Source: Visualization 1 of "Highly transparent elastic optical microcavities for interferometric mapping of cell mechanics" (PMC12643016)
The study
The authors make a soft, transparent microcavity from a high-refractive-index elastomer without a gold top layer. Cells sit on it, and elastic resonator interference stress microscopy (ERISM) uses light interference to measure how they deform its surface, without labels.

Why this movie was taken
It is a long-term test of the new substrate. NIH-3t3 mouse fibroblasts were seeded on a microcavity (stiffness given as 30 kPa in the methods, about 34 kPa in the related figure; fibronectin-gelatin coating) and kept at 37 °C and 5% CO2. Left: phase contrast. Right: displacement map of the same field, in nm, colour scale -100 to 100; yellow to white is upward, purple to black is downward, orange is near zero. No fluorescent marker is used. One measurement every 20 min; the printed clock runs from 0 to 50.33 h, and imaging began 2 h after seeding. Scale bar 50 µm.

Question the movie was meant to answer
How do the cells behave on this substrate over about two days, and how does the surface displacement change, if at all?

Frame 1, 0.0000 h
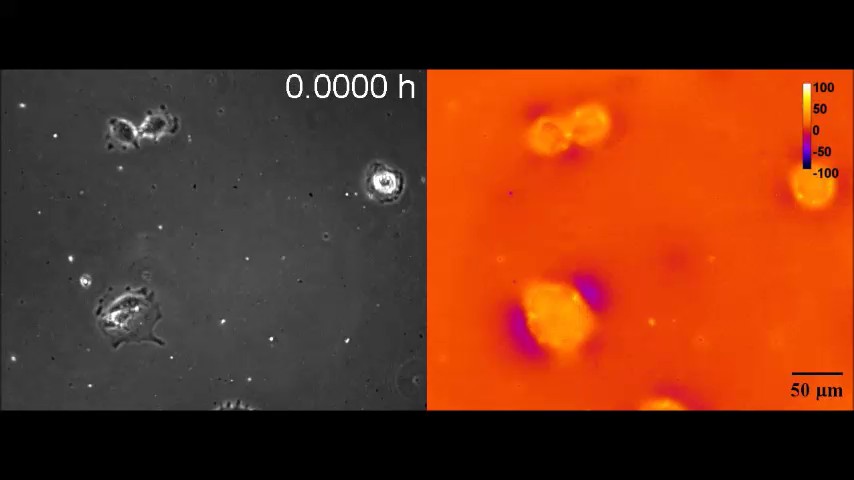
NIH-3T3 fibroblasts attach through integrins to the fibronectin-gelatin coat, spread by pushing out actin-rich lamellipodia, and pull inward with actomyosin bundles anchored at focal adhesions. Inward pulling on a soft, nearly incompressible elastomer should lift the surface beneath the cell and draw it down just outside the edge, so the displacement map gives an indirect readout of contractility. The experiment follows whether cells stay adherent, migrate and divide for two days, and whether their mechanical imprint moves, strengthens or relaxes with them.

Two hours after seeding, the cells are sparse and at different stages of spreading. The most spread cell has flattened and extended pointed protrusions. It already appears to contract along one main axis, since two indentations of several tens of nanometres flank its raised footprint on opposite sides. The touching pair, perhaps recent sisters or simply neighbours, produces only faint dips. The rounded, phase-bright cell lies over a raised disc with almost no surrounding dip, which suggests weak adhesion and little organised traction. Because even this cell gives a fairly uniform raised signal, part of the lift may be optical, from the cell's refractive index without a gold layer; the dips outside the cells are the safer sign of force.

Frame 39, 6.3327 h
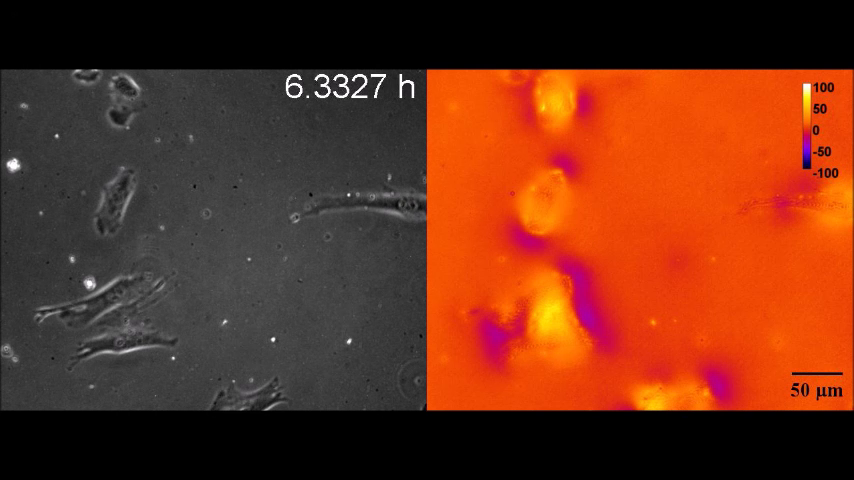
The fibroblasts have moved from early spreading to polarised migration, and their traction has concentrated at their ends. The formerly rounded cell spreads within about an hour and is a spindle by two hours. A dip forms beyond its tip as it spreads, which supports the reading that it pulled little before. Later, as it thins into a long process, that dip becomes shallower, perhaps because the slender tip exerts less force.

The touching pair loses its dips near three hours as the cells pull apart, then one migrates several tens of micrometres away, elongates, and regains dips at both ends. Rebuilding adhesions and stress fibres would explain this loss and return.

The "most spread cell" resolves into two elongated cells; with no rounding visible, it was probably two overlapping cells rather than one that divided. Their shared raised centre and long trough now add both cells' pulls. The dips shift as the cells reshape, so the elastomer appears to report current force.

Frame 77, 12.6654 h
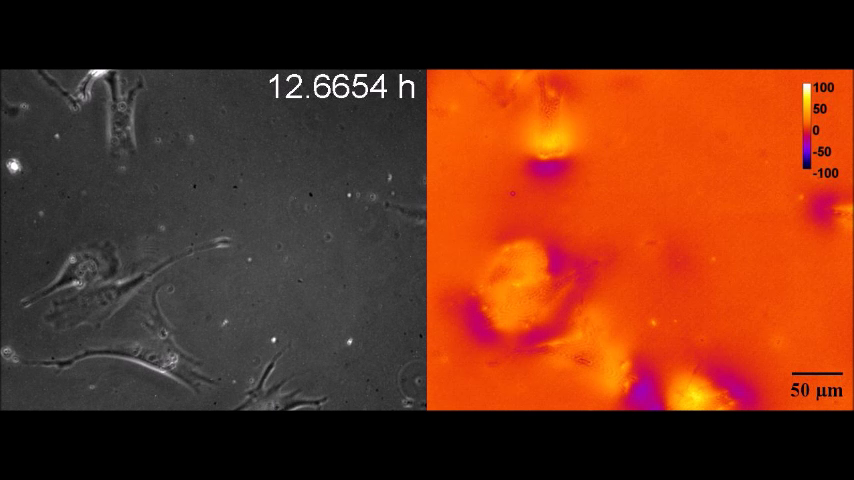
The fibroblasts now migrate into contact and pull across shared gaps, while their traction shifts from one adhesion site to another. The cell that left the early touching pair crawls to the upper elongated cell, touching its thin process by 9 h and lying alongside by 10 h. By 12.7 h their raised footprints have merged, with dips around the common rim rather than at each cell's ends; the map cannot separate their forces here, or show whether they formed junctions.

That upper cell pulled hard at its leading tip near 9.3 h, but as the tip stretched into a thin process its dip faded. This again links slender tips with low force, probably through weaker adhesions. The topmost cell does the reverse, deepening the dip at its lower end within about an hour. Beside it, an incoming cell draws up into a phase-bright spindle at 7 h and a sphere by 7.3 h, loses its faint lift and moves out of view by about 8 h with no division seen, so it probably detached.

The cell with the long process pulls it back from 9.7 h, fastest at first (about 55 µm in 40 min), and leaves. The vacated surface is near zero, but the process had barely deformed it, so this only weakly tests elastic recovery.

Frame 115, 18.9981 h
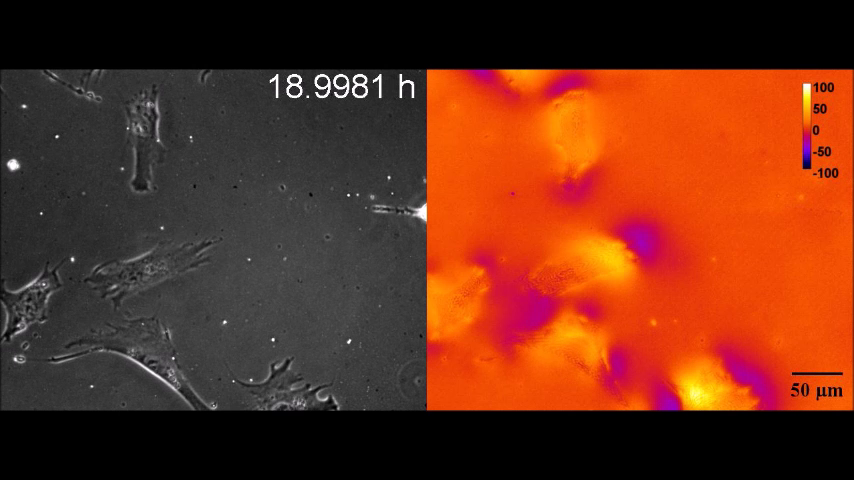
The fibroblasts break up their cluster, and the middle cell then moves its traction from its rear to its front. The two overlapping cells separate slowly. The one carrying a phase-bright granule crawls away from 14 h, and by 18 h a clear gap divides them. Contact repulsion is possible, but hours of overlap argue against a quick response. A deep dip forms beside the triangular cell near 16.7 h, and another lies between the three cells at 18 h, where their pulls probably add. Within the next hour that dip becomes shallower, while the middle cell extends a ragged front with a strong dip ahead and a raised crest behind, as expected if new adhesions engage there.

The cell entering opposite them spreads by 16.7 h, pulls most strongly at 17.7 h, with a dip of about -50 nm ahead of its front, then retracts by 18.3 h. At 19 h a thin process joins a phase-bright body at the field edge over nearly flat elastomer, suggesting lost traction; this could be retraction or mitotic rounding. The topmost cell moves fully into view with dips at both ends.

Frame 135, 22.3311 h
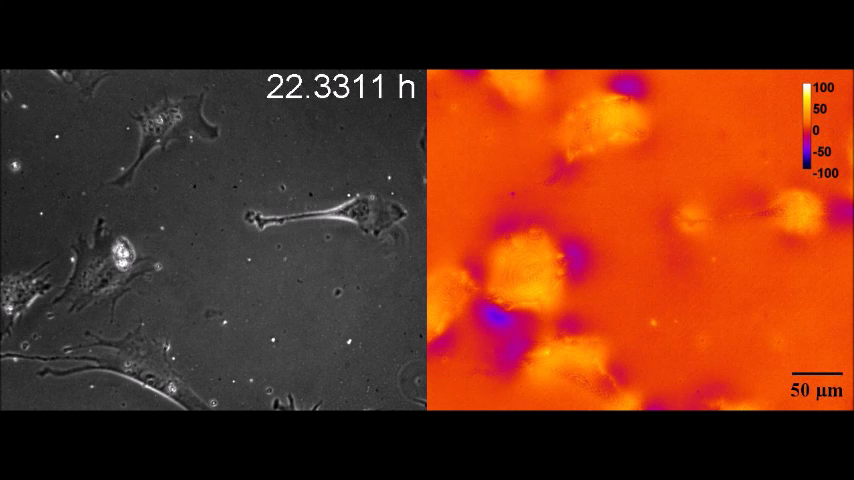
The fibroblasts repeatedly abandon one front and build another, and the dips follow. The middle cell's front slims into a process by 20 h and its strong dip fades while its body shifts toward the left-hand cell, touching it. It then broadens and pulls on several sides: a deep dip opens toward the triangular cell near 20.7 h, and by 22.3 h the deepest lies in the gap among all three, where pulls may add. The contact loosens by 21.7 h as the left-hand cell moves back.

The bright body seen at 19 h was a cell crawling in, which argues against mitotic rounding. Its tip fans out within 20 min and the body follows. It spreads with opposing dips, then reverses, with a dip ahead of its new front and little along its slender tail. The topmost cell turns similarly.

A phase-bright clump rests beside the topmost cell for about an hour, then moves roughly 150 µm between 21.3 and 21.7 h, far too fast for a crawling fibroblast, and leaves no clear imprint of its own. It is probably a loose or dying cell carried by the medium; it ends on the middle cell.

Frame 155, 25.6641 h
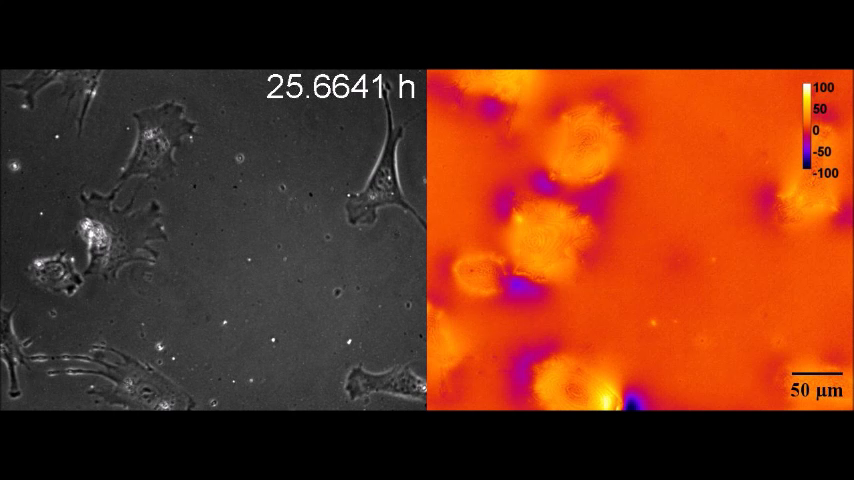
The fibroblasts drop and rebuild traction within tens of minutes, and the left-hand cell has probably divided. By 22.7 h it has drawn up into a phase-bright body and its raised footprint is gone, as expected if mitotic rounding dismantles stress fibres and adhesions. Two elongated bright bodies follow at 23.3 h, then two small cells move apart. Cleavage itself is not resolved, so retraction beside an incoming cell remains possible. The small cell by the middle cell flattens over a raised disc with weak dips, like a newly spreading cell. Rounding also shrinks contact, so the missing lift cannot by itself separate force from an optical effect. The dip in the shared gap deepens to about -80 nm at 23 h while the left-hand cell is rounded, so the middle and triangular cells make most of it.

The right-hand cell withdraws its long tail within 20 min, and the elastomer beneath flattens. The topmost cell reverses, fanning its tail out to meet the middle cell by 24.3 h. The middle cell pulls along one axis at 25 h, with deep opposing dips that soon fade as the two footprints separate. The triangular cell now makes the sharpest imprint, a crest beside a near-limit dip, suggesting force focused on a small adhesion site.

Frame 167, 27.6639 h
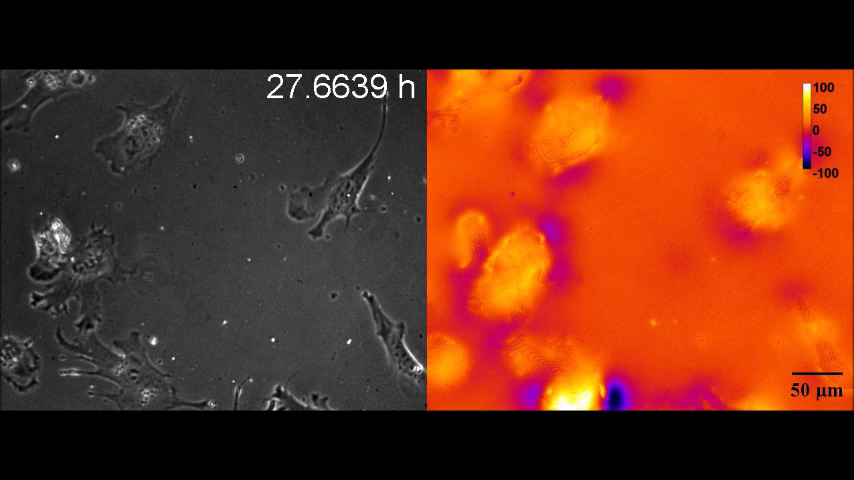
The middle fibroblast builds an opposing pair of pulls, then drops them as it moves toward the triangular cell. Its lower dip reaches nearly -100 nm by 26 h, before any front is visible there. The gap facing the topmost cell then deepens until 27 h, although the bridge between these cells has already gone by 26.3 h, so their pulls probably add through the elastomer. By 27.7 h the middle cell has fanned a ragged front over the old lower dip, which is gone, and the upper one has faded, consistent with rear adhesions releasing. The small cell's footprint joins the middle cell's near 27 h, then separates, and the phase-bright clump now lies over the small cell.

The right-hand cell broadens its front and its body follows, leaving a thin tail with little dip. The lower-right cell narrows to a spindle with a faint imprint.

The triangular cell keeps its crest and near-limit dip for two hours, suggesting a more stable adhesion, though both creep about 15-20 µm inward as the margin beyond thins into a process, so the anchorage is sliding or being replaced. Cells arriving alongside may add force.

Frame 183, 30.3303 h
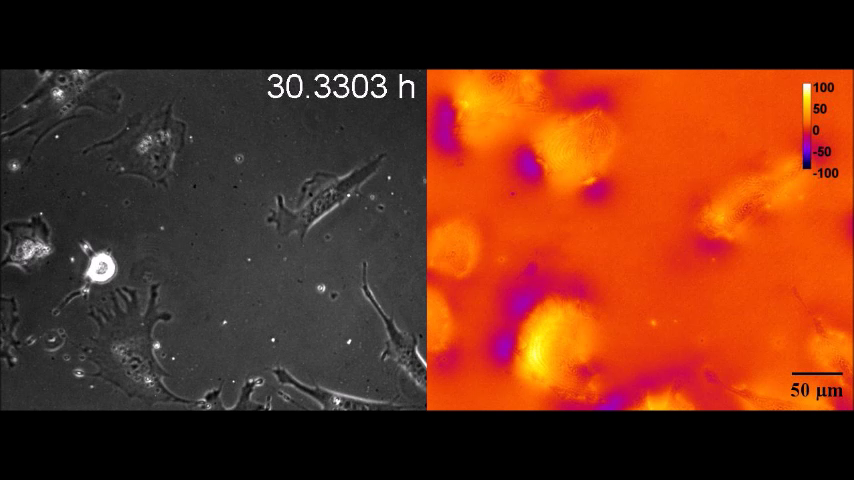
The middle fibroblast pulls hard, then gives up its traction and rounds up, probably to enter mitosis. It holds opposing dips near 28.3 h and moves against the triangular cell. By 29.3 h a near-limit dip lies beside their contact, where both may pull. Its margin then shrinks back to spikes, probably retraction fibres. Its raised footprint hollows at 29.7 h and is nearly gone by 30 h, while the body is still ragged, so force falls before rounding is complete. The contact dip is still about -65 nm then, so the triangular cell supplies much of it. By 30.3 h the middle cell is a phase-bright sphere on thin fibres over almost flat elastomer. Division is not yet visible, so detachment or death remains possible.

The triangular cell's "more stable adhesion" was temporary: its long-lived dip weakens by 29 h and is gone by 30.3 h. It now fans toward the rounded cell, with its crest on the opposite side from the old one.

The small cell separates, still carrying the clump. The right-hand cell withdraws its tail by about 29 h, broadens sideways, then elongates again with only a weak dip. The topmost cell now pulls at several corners as a neighbour spreads alongside.

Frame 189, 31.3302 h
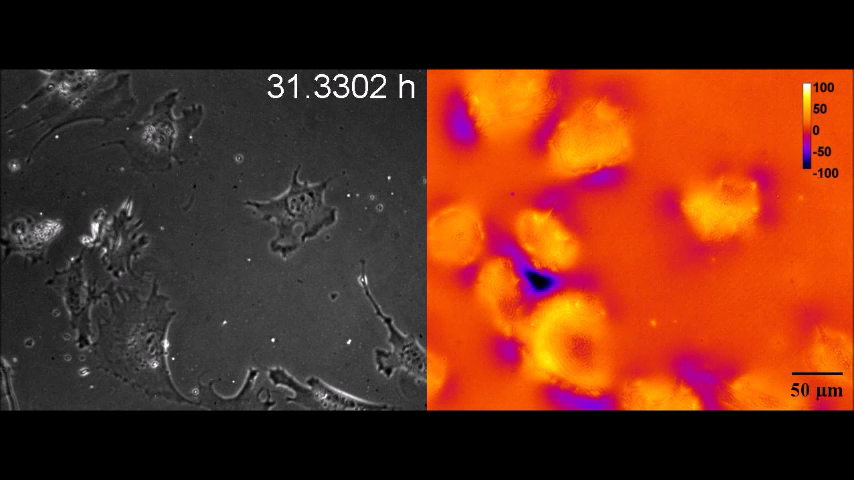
The middle fibroblast divides, and its two daughters regain traction within about 40 minutes, so the rounding was mitotic rather than detachment or death. By 30.7 h the sphere has become an uneven bright body, with one daughter already flattening along the lower-left fibre. By 31 h two ragged cells flank a bright junction, and by 31.3 h they are separate. Retained fibres probably guide this fast respreading as integrin adhesions re-form. Faint lift returns at 30.7 h, then two distinct footprints. The dip between the daughters and the triangular cell deepens to the map limit by 31.3 h, where all three may add force.

The triangular cell's lift becomes a ring around a lower centre beneath its nucleus, perhaps from pulling at its periphery or the nucleus being pressed down.

The right-hand cell pulls at its tail tip at 31 h, then withdraws it and becomes compact and many-cornered. The topmost cell loses its side dip and pulls along its lower edge instead.

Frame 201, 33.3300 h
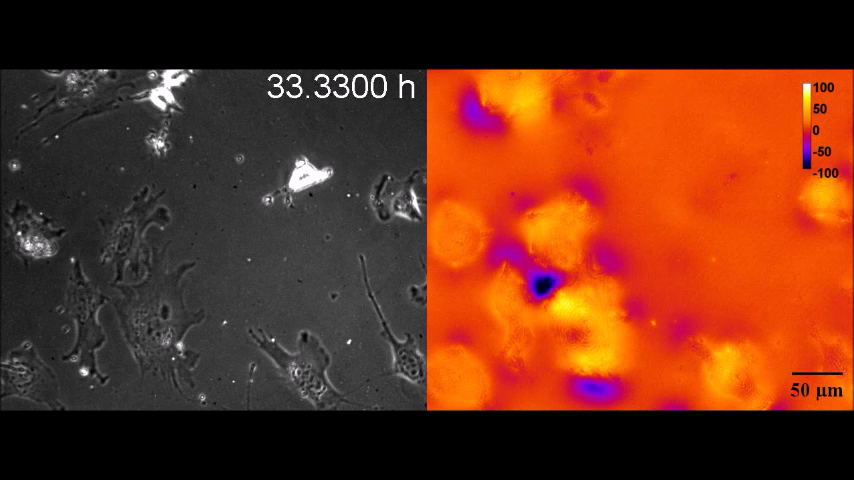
Two fibroblasts abruptly give up traction, probably to enter mitosis, while the new daughters strengthen theirs. The right-hand cell elongates, extends a thin process by 32.3 h and still has lift and faint dips at 32.7 h. By 33 h its lift is nearly gone although spiky arms still hold it down, and by 33.3 h it is a phase-bright, angular body over flat elastomer. Force is lost before rounding is complete, as expected if stress fibres and adhesions disassemble first. The topmost cell moves to the field edge, narrows and loses its footprint by 32.7 h, then becomes bright. Detachment remains possible for both, since no clear division is visible.

The upper daughter broadens, and the dip on its far side outlasts the topmost cell's traction, so this pull is largely its own. The dip it shares with its sister and the triangular cell stays near the limit for two hours, shrinking by 33.3 h. The triangular cell's ring breaks into patches as its lower dip sharpens, suggesting that adhesions are reorganising.

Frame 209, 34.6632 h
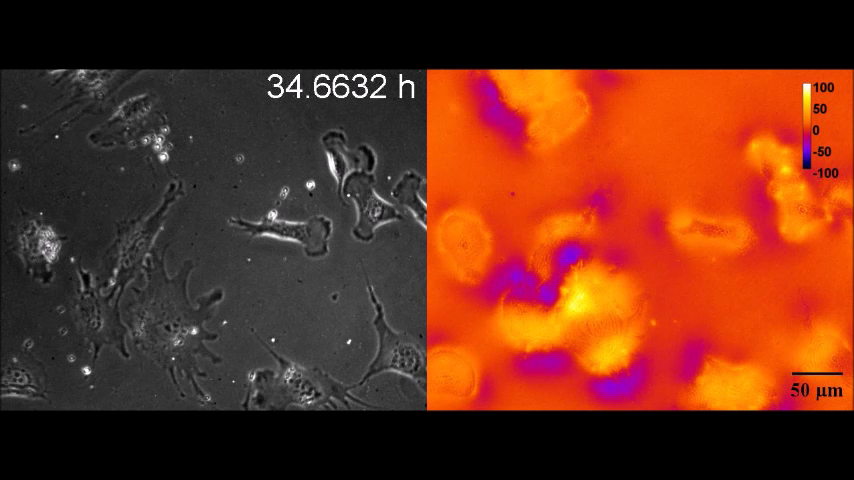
The right-hand fibroblast divides, confirming that its loss of traction was mitotic rounding rather than detachment. By 33.7 h one daughter pushes a broad lamellipodium from the bright, lobed body, and a small lift appears under this fan while the surface beneath the still-bright part remains nearly flat. By 34 h each daughter has a footprint although a bright bridge still joins them; they separate by 34.3 h and elongate by 34.7 h. Only faint dips accompany them, so adhesion and spreading probably recover before strong, organised traction does. One daughter now touches the cell that entered beside it. The topmost body also flattens and regains lift by 33.7 h, so it was not lost; division is likely, but its sister is not clearly traceable.

The upper daughter of the earlier division narrows and slides down between its sister and the triangular cell. Their shared near-limit dip persists to 34 h, then splits into shallower dips, as expected if pulls are redistributed among new adhesions. The triangular cell's central hollow fills in.

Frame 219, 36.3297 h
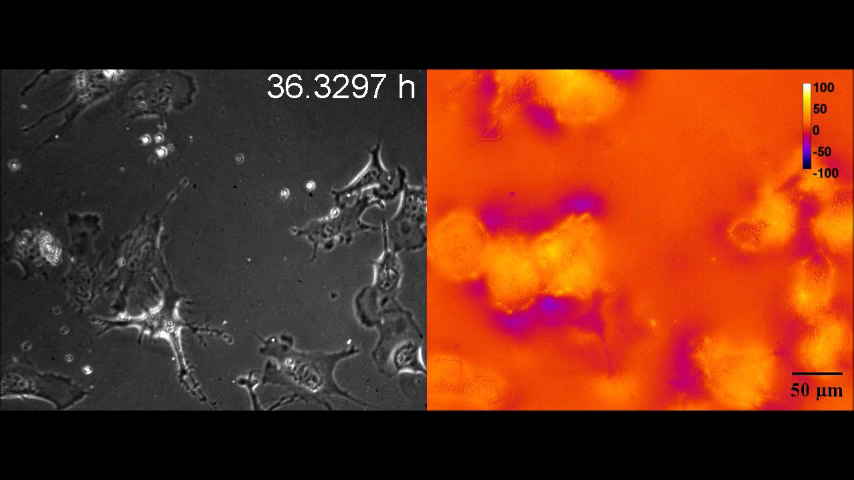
The large triangular fibroblast pulls harder than before, then drops almost all its traction within 20 minutes, probably to round up for mitosis. It keeps its raised footprint while its margin draws into concave edges between pointed anchors; by 36 h a crest near the map limit and deep dips at new sites suggest force concentrating on a few adhesions. At 36.3 h it is a compact, phase-bright body on long retraction fibres, over nearly flat elastomer. Division is not yet visible, so abrupt retraction remains possible, but the middle cell also pulled hard about an hour before its mitosis.

The earlier daughters gain lift as two joined footprints with dips above and below, so the remaining lower dip is probably largely their own pull.

The right-hand cell's elongated daughter withdraws its tail, fans into its neighbour by 35.3 h, then extends away, possibly contact repulsion. A neighbour crawls off behind a broad lamellipodium, its tail thinning over little dip.

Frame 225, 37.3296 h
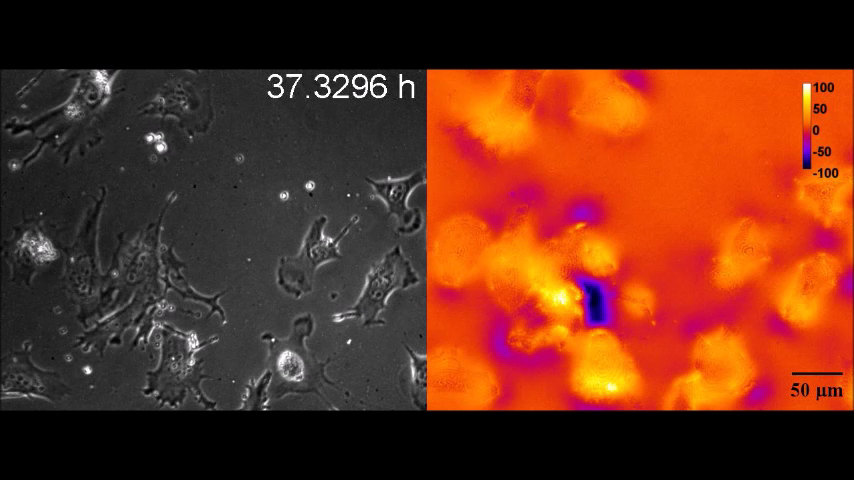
The large triangular fibroblast divides, confirming mitotic rounding, and its daughters regain strong traction within about 20 minutes of the bright, lobed stage. At 36.7 h several bright lobes lie along its old anchors, with only one lower lobe over a faint lift. By 37 h one cell has flattened below, another fans out to the left, and a branched, slender extension follows the right-hand fibres. Three separate cells would suggest a multipolar division, but cytokinesis is not resolved, bright beads still lie between the parts, and no nucleus is visible in the slender one, so it may be a process of the left-hand daughter.

The lower daughter reaches near-limit lift at 37 h, then weakens as its lower dip fades. The deep dip among these parts persists and changes shape, probably where pulls add, though its abrupt edges could include fitting error. Slow traction recovery after division is therefore not general.

The lower-right cell draws its body into a bright mound and loses its side dip but keeps its lift, so mitotic entry is uncertain. The right-hand neighbours move apart, one trailing a thin tail with little dip.

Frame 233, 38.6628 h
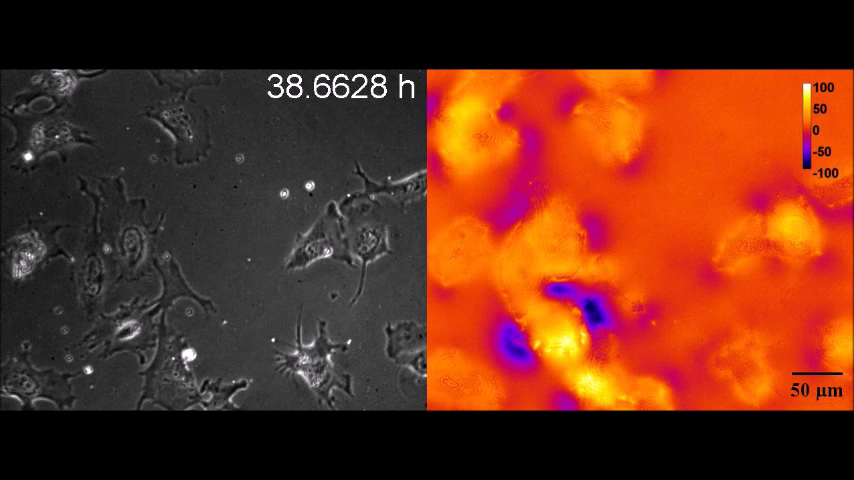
The upper-left fibroblast loses almost all its traction within 20 minutes, divides and pulls again. By 37.7 h it is a bright, elongated body whose broad lift has nearly vanished. It becomes lobed by 38 h, flattens over renewed lift by 38.3 h, and two separate cells are visible at 38.7 h, with dips beside them. Retained arms may speed this respreading.

The elongated cell beside the lower daughter now pulls mainly along its own axis. A dip deepens at its lower-left end from 37.7 h, opposite the persistent near-limit dip, with a crest between. The latter splits by 38.7 h, probably as neighbouring adhesions rearrange. The branched extension widens into a sheet that appears to run into this cell by 38.7 h, so it is probably the cell's own process and the triangular cell probably gave two daughters.

The lower-right cell's bright mound was not mitotic rounding: it flattens by 38 h without dividing and fans out, then retracts to spikes at 38.7 h as its lift weakens. The spindle-shaped cell on the right nearly loses its lift as it stretches, then withdraws its long process within 20 minutes and meets its neighbour.

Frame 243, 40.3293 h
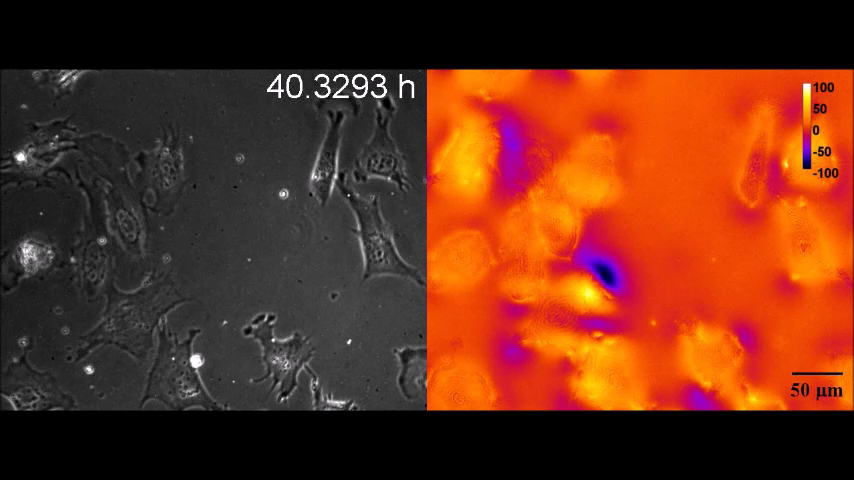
The lower-right fibroblast enters mitosis and divides, so its retraction to spikes and falling lift at 38.7 h were the start of rounding. By 39 h it is an intensely phase-bright, elongated body held by retraction fibres over almost flat elastomer. At 39.3 h one daughter already flattens over renewed lift while its sister stays bright; by 39.7 h a dip flanks the first, and by 40.3 h another lies on the side toward the sister, still apparently joined by a thin process. This again suggests that traction returns with adhesion during respreading.

The right-hand pair crowds together at 39 h, then separates, possibly by contact repulsion. One cell migrates away behind a crescent lamellipodium, its lift fading as it stretches; the other spreads between concave, probably tensed, edges with little dip.

Among the triangular cell's descendants, the elongated cell flattens by 39-39.3 h into one continuous sheet with the branched process, which supports two daughters rather than three. Its lower-left dip weakens. On the branched side, three dips of about 50-60 nm surround a small crest at 39.7 h; by 40.3 h the outer ones have given way to a single dip at about the map limit and the inner one has faded to about -40 nm, suggesting that force has shifted to this outer margin.

